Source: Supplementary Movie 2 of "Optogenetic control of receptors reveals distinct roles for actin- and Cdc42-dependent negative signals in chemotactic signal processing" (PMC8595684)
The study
The authors use a light-activated Gi-coupled receptor, zebrafish parapinopsina, with a Cdc42 FRET biosensor in human neutrophil-like cells (differentiated PLB-985) to study how receptor signals are processed. UV light switches the receptor on; light above 530 nm switches it off.

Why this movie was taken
It tests local receptor stimulation in a single cell. The cell expresses receptor and sensor, was preincubated with 9-cis-retinal and lies under agarose on glass, imaged by TIRF at 60x. Pulses from a 407 nm laser spot (about 2 µW) are aimed at the right edge; the stage is moved automatically to keep the chosen edge on the spot. Left: raw sensor fluorescence (grey; channel not stated). Right: FRET ratio, reporting Cdc42 activity (colour bar 0.80 blue to 1.03 yellow, higher is more active). Purple circle: stimulation site. Scale bar 25 µm. Time in seconds is printed; the last frame reads 145 sec. Images were taken every 3 or 5 s (which one is not stated). The movie opens with a title card.

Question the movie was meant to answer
What, if anything, happens to the cell's shape, position and Cdc42 activity pattern while one edge is stimulated?

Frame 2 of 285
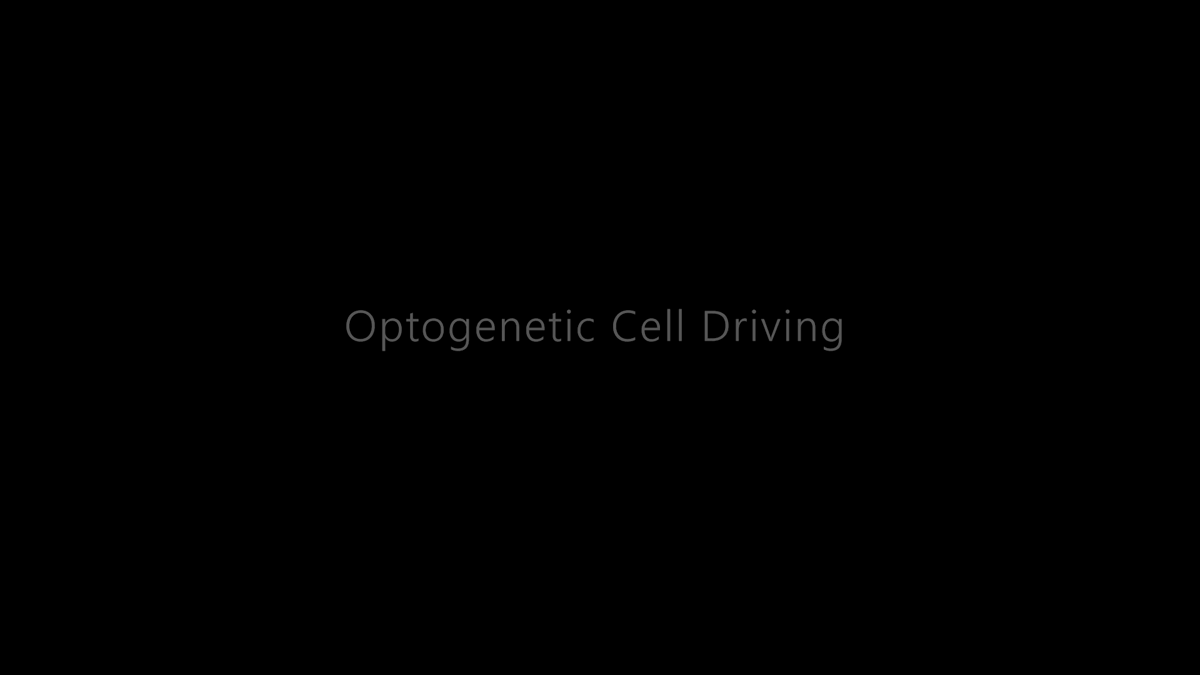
The system is a single human neutrophil-like cell, a differentiated PLB-985, that crawls by extending an actin-rich front and pulling in a contractile rear. In neutrophils, chemoattractant receptors normally couple to Gi: the active receptor frees Gβγ, which acts through exchange factors and PI3K to load Rho-family GTPases such as Cdc42 and Rac with GTP. In other work, active Cdc42 concentrates toward the leading edge and helps steer it, while RhoA and myosin II dominate the back.

Here parapinopsina stands in for the chemoattractant receptor. With 9-cis-retinal bound as its chromophore, it is switched on by the 407 nm spot, so the input can be confined to one edge without a diffusing ligand. The FRET sensor reports the output, Cdc42 activity near the glass-facing membrane, where the agarose holds the cell flat. The experiment asks whether this local input reorganises Cdc42 and shape, and whether the cell then moves. Because the stage keeps the spot on the chosen edge, displacement may have to be judged against the substrate.

The cell's state is still unknown: only the title card, "Optogenetic Cell Driving", is showing, so its starting polarity and Cdc42 pattern cannot yet be judged. The title names the authors' aim and is not evidence of a response.

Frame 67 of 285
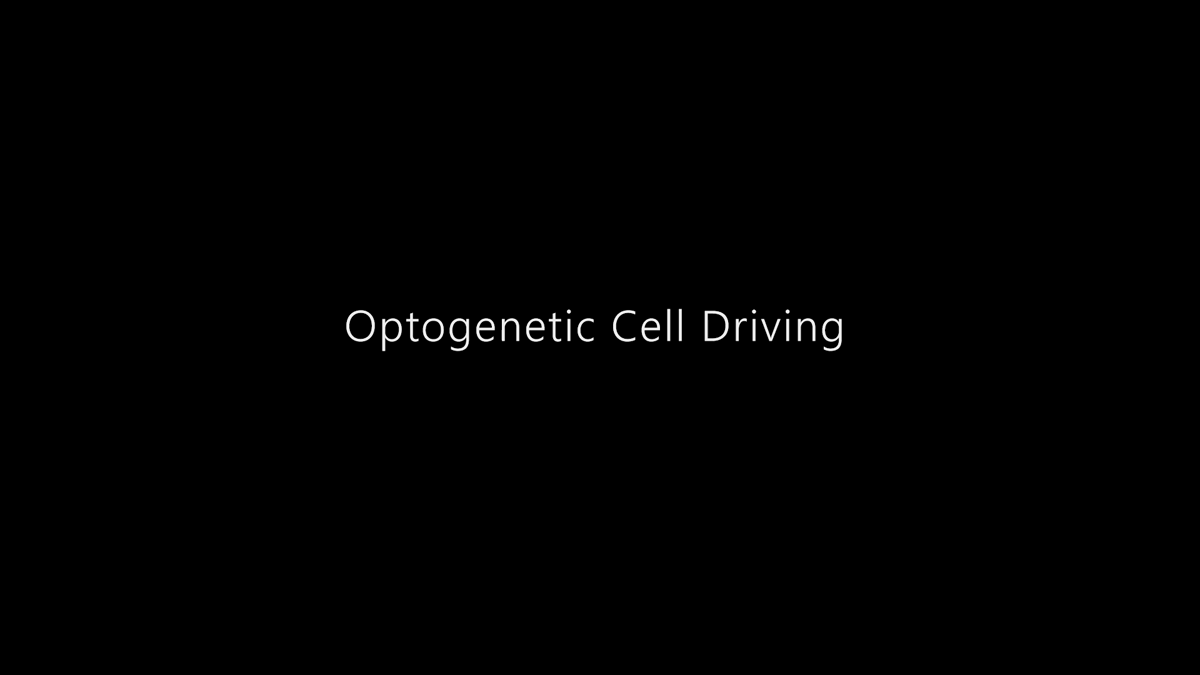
The cell is still out of view: only the title card has been on screen over this interval, so nothing can be said yet about its polarity, its Cdc42 pattern or any response to light. No experimental time has been shown either, so these frames are not a quiet baseline before stimulation.

The first image of the cell will therefore matter. If Cdc42 activity is already higher at the edge chosen for the spot, later movement that way could be the cell's own persistence, since polarised neutrophils keep a front without any outside gradient. If activity is even, or higher elsewhere, a new Cdc42-rich front forming at the spot would be stronger evidence that local Gi signalling sets the direction.

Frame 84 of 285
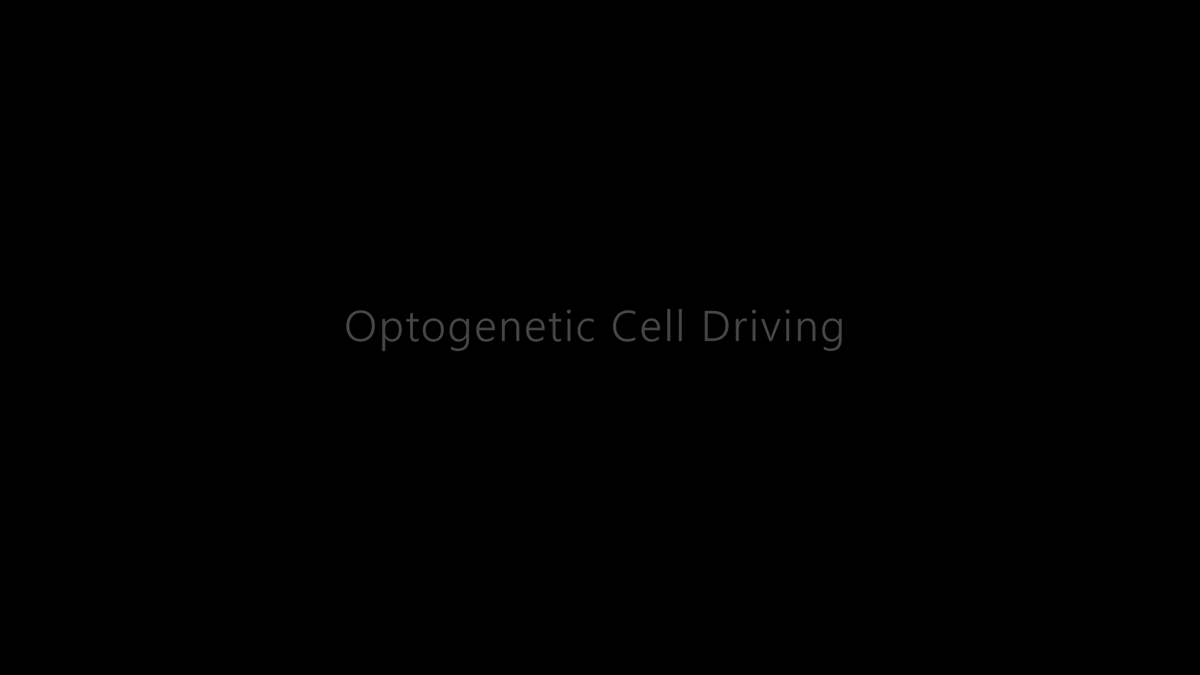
The cell has still not appeared: the title is only fading out, which is editing and not a change in sensor signal, so this interval says nothing about its polarity, Cdc42 activity or response to light.

When it does come into view, timing will help as much as position. In neutrophils, Gi signalling generally reaches Rho-family GTPases within seconds, while a protrusion takes longer to build because actin must polymerise and push the membrane out. If the spot drives the cell through this pathway, Cdc42 activity should probably rise near the stimulated edge before, or together with, its advance. With an image only every 3 or 5 s, a short lead could be missed. An edge that advances first, with Cdc42 rising later, would fit better with a front that was already moving on its own.

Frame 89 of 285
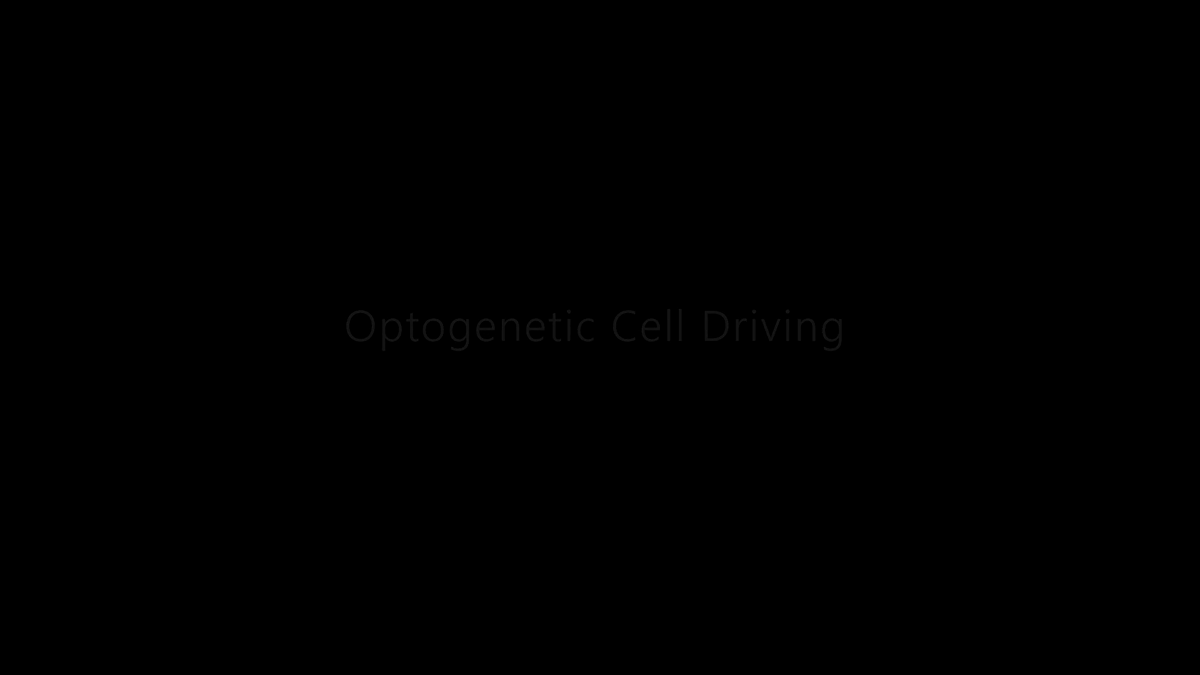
The cell is still not visible: the title has almost faded to black, so this interval adds no evidence about its polarity, Cdc42 activity or response to light.

One property of the receptor will matter once the cell appears. Parapinopsin is bistable: its light-activated form is thermally stable, keeps its retinal and reverts when it absorbs longer-wavelength light, although in zebrafish pineal cells a receptor kinase also quenches it in the dark (PMC7881645). In closely related experiments with this receptor and a red-shifted Cdc42 sensor, each sensor image switched the receptor off and the next pulse switched it on again (PMC8595366). If that holds here, the input is a train of short pulses, and active receptor has only the gap between a pulse and the next image in which to diffuse away from the spot. Cdc42 activity that stays at the stimulated edge would then be partly explained by this optical reset, as well as by local positive feedback or inhibition elsewhere in the cell. A rise across the whole cell would suggest that active receptor or its downstream signals had spread before the reset.

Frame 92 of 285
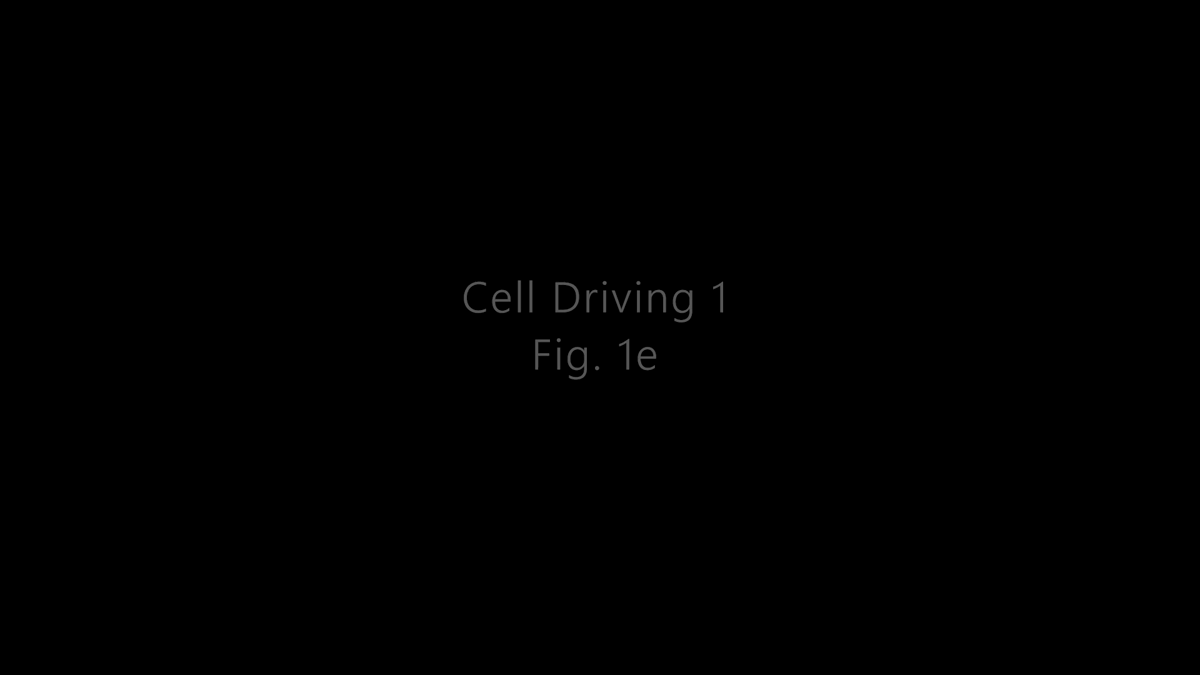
The cell is still not in view, so its polarity, Cdc42 activity and response to light remain unknown. A second title, "Cell Driving 1, Fig. 1e", has replaced the first, and it suggests that the recording to come is one numbered example, probably of several.

That limits what this cell can show. Neutrophil-like cells vary widely in how strongly they are polarised and how much receptor they express, so one cell's response can show what the pathway is able to do but not how often it does so. The 407 nm light could also act without the receptor, for example through photodamage or oxidant production. A cell lacking parapinopsina or retinal would be the control for that, and nothing shown so far provides one.

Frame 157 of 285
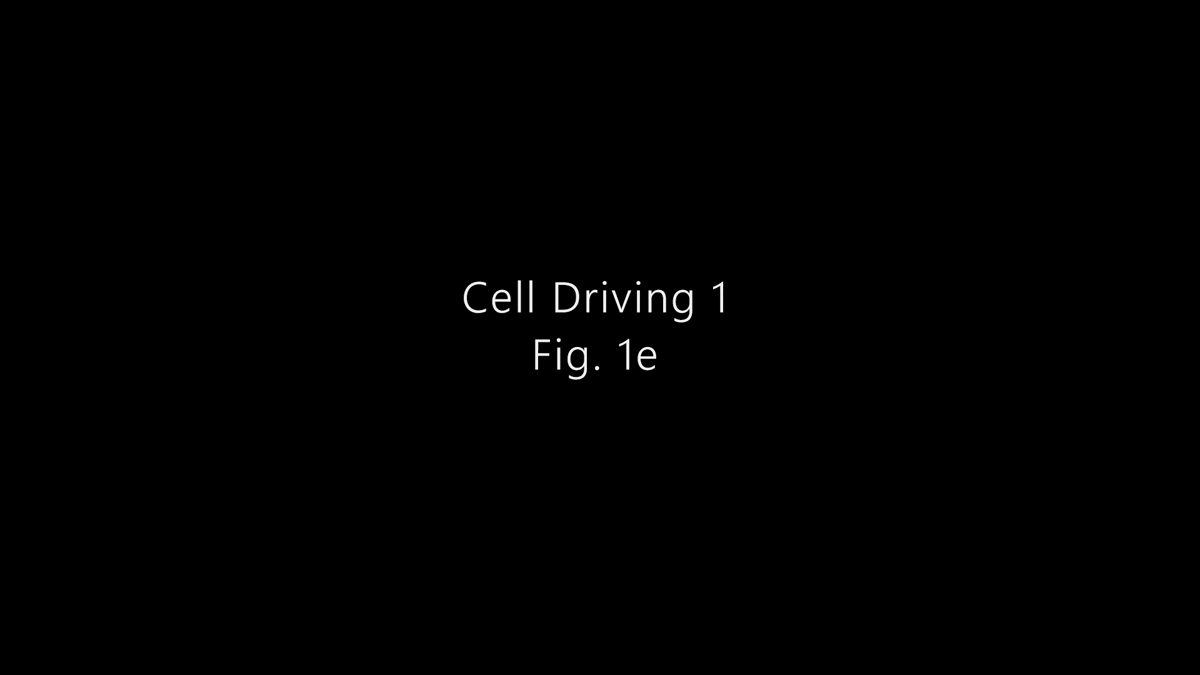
The cell has still not appeared; only the "Cell Driving 1, Fig. 1e" title has been on screen, so this interval adds nothing about its polarity, Cdc42 activity or response to light.

When the cell does appear, its rear will be worth following along with its stimulated edge. A neutrophil moves its whole body only if protrusion at the front is matched by myosin-driven retraction at the back. If the lit edge spreads while the opposite edge stays put, local Gi signalling has probably produced a protrusion without organising the whole cell. If the far edge also retracts and Cdc42 activity is lower there, the local input has more likely been converted into front–back polarity, although a cell that was already polarised toward the spot would look the same.

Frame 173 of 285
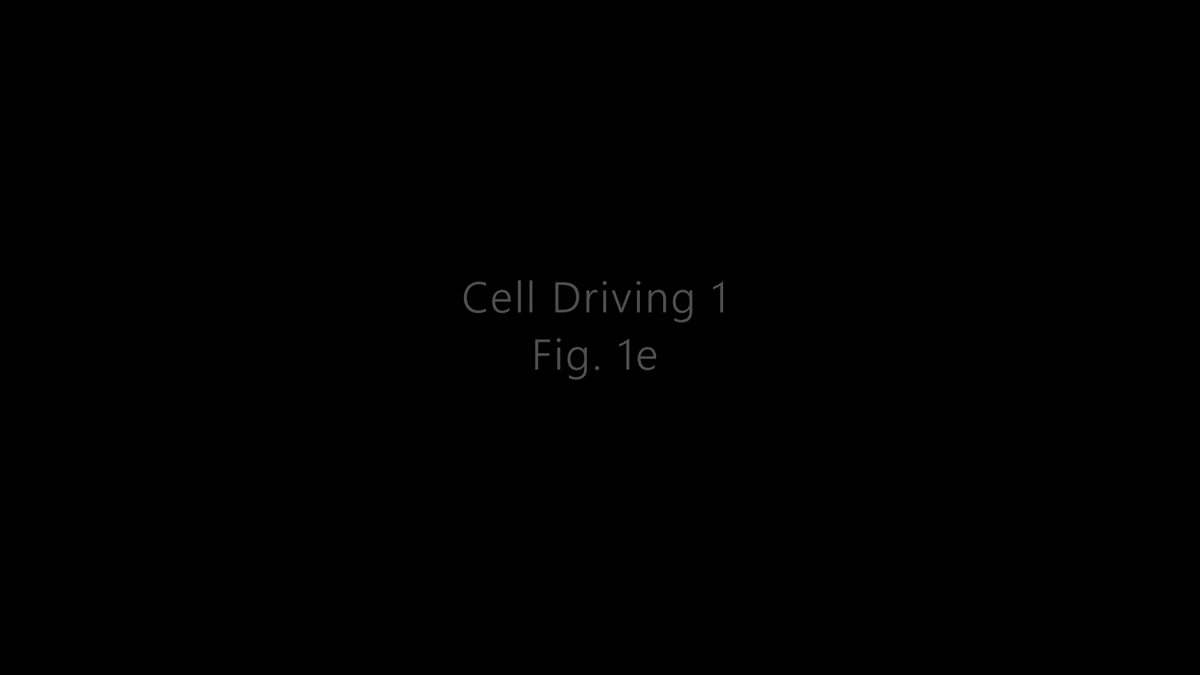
The cell is still out of view: the second title is only fading out, so this interval adds nothing about its polarity, Cdc42 activity or response to light.

When it appears, the raw sensor fluorescence and the FRET ratio will answer different questions. TIRF excites only sensor within roughly 100–200 nm of the glass, so the raw signal reports where the cell's underside lies close to the substrate and how much sensor is there; it can brighten simply because a protrusion presses down. The ratio largely cancels those differences and reports Cdc42 activation itself. A stimulated edge that spreads in the raw image without a higher ratio would therefore show a change in shape or contact but not local Cdc42 activation. A raised ratio there would support activation, though values at a thin, dim margin are the least reliable.

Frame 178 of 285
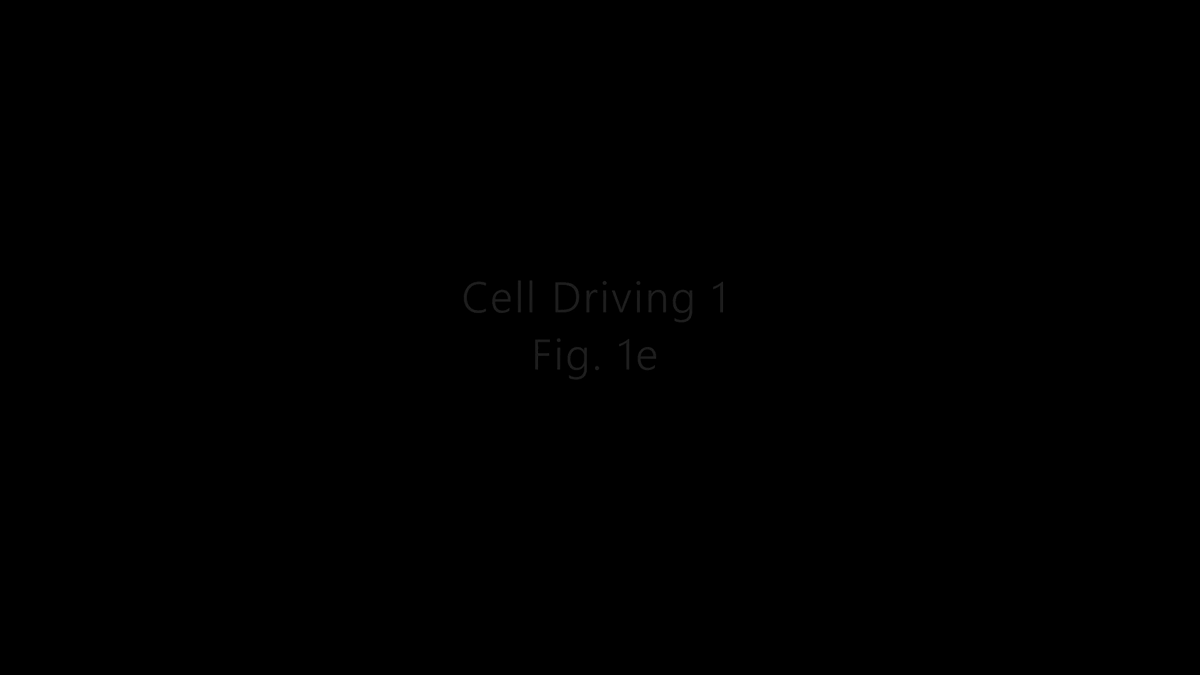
The cell is still out of view: the second title has nearly faded to black, so this interval gives no evidence about its polarity, its Cdc42 activity or any response to light.

The length of the recording does set what to expect. Neutrophil-like cells typically crawl at roughly 10 µm per minute, so in the 145 s on the movie's clock a steadily migrating cell could cover perhaps 20–25 µm, about the length of the scale bar and more than a typical cell body. That is probably long enough to tell sustained whole-cell movement from a single protrusion that extends and then collapses. It is too short for new gene expression to matter, so any response would have to come from signalling proteins and cytoskeleton already present in the cell.

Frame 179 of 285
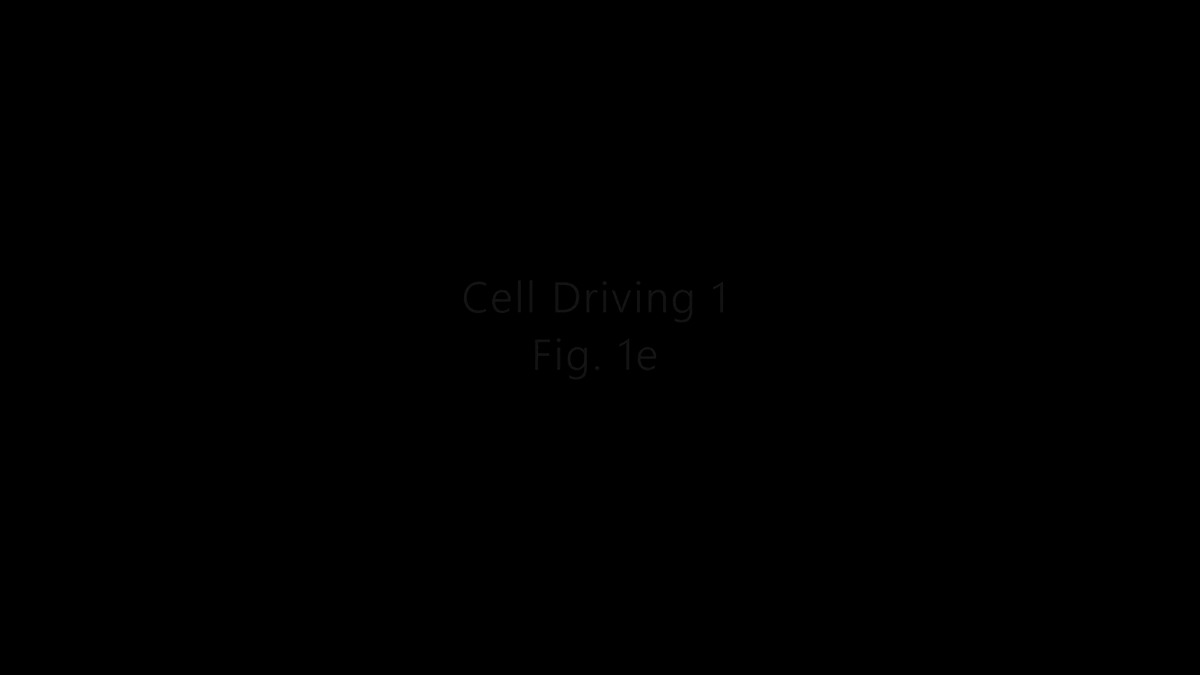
The cell is still hidden behind the last of the fading "Cell Driving 1" title, so nothing can yet be said about its shape, position or Cdc42 activity. The fade is editing and covers no experimental time. The cell's biology has therefore not advanced since the previous note, and its state before stimulation remains unknown.

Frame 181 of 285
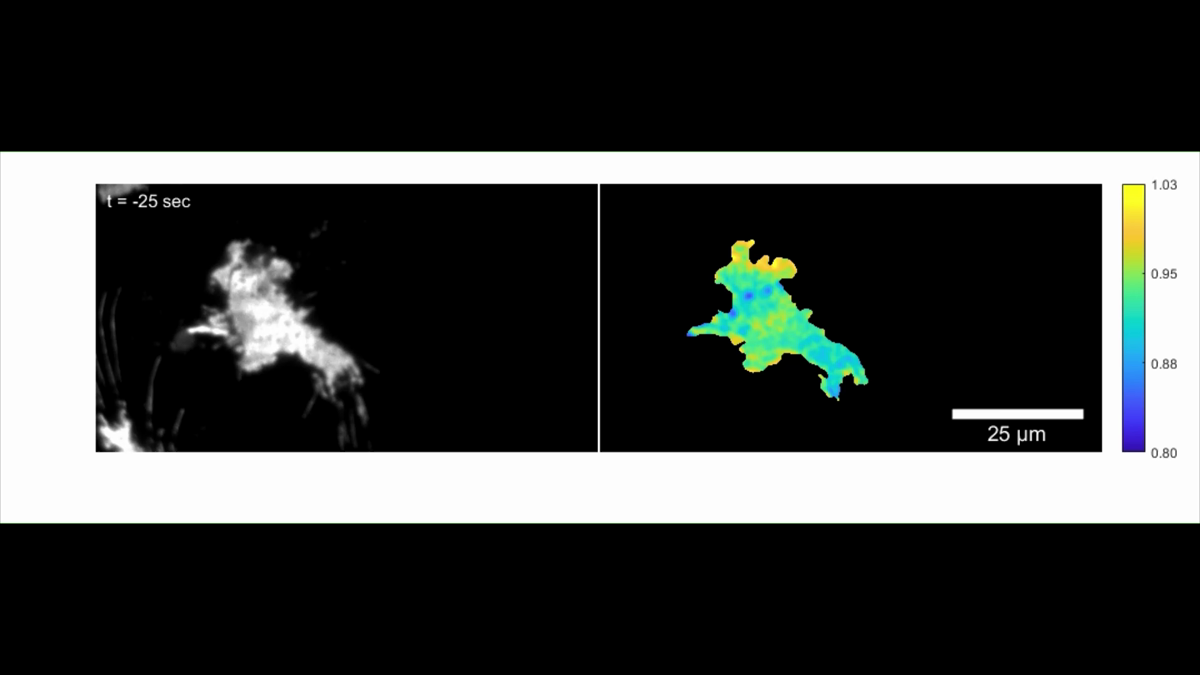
The cell is at rest from the optical input: the clock reads −25 s and no stimulation spot is drawn, so this is the unstimulated baseline. Its Cdc42 is already uneven. The ratio is highest along the short lobes at the upper end, with smaller patches on the lower margin, and lower in the centre and along the arm reaching toward the lower right. The cell has probably set up a spontaneous front at the upper lobes, with the arm as a trailing region. Thin strands near the arm's tip resemble retraction fibres left by a withdrawing edge, though one frame shows no direction.

If the spot lands on this right-hand arm, it will test a low-Cdc42 region, so a new front there would be hard to credit to existing polarity. The cell spans about 35 µm, so my earlier estimate of 20–25 µm of travel would be less than one length of this cell.

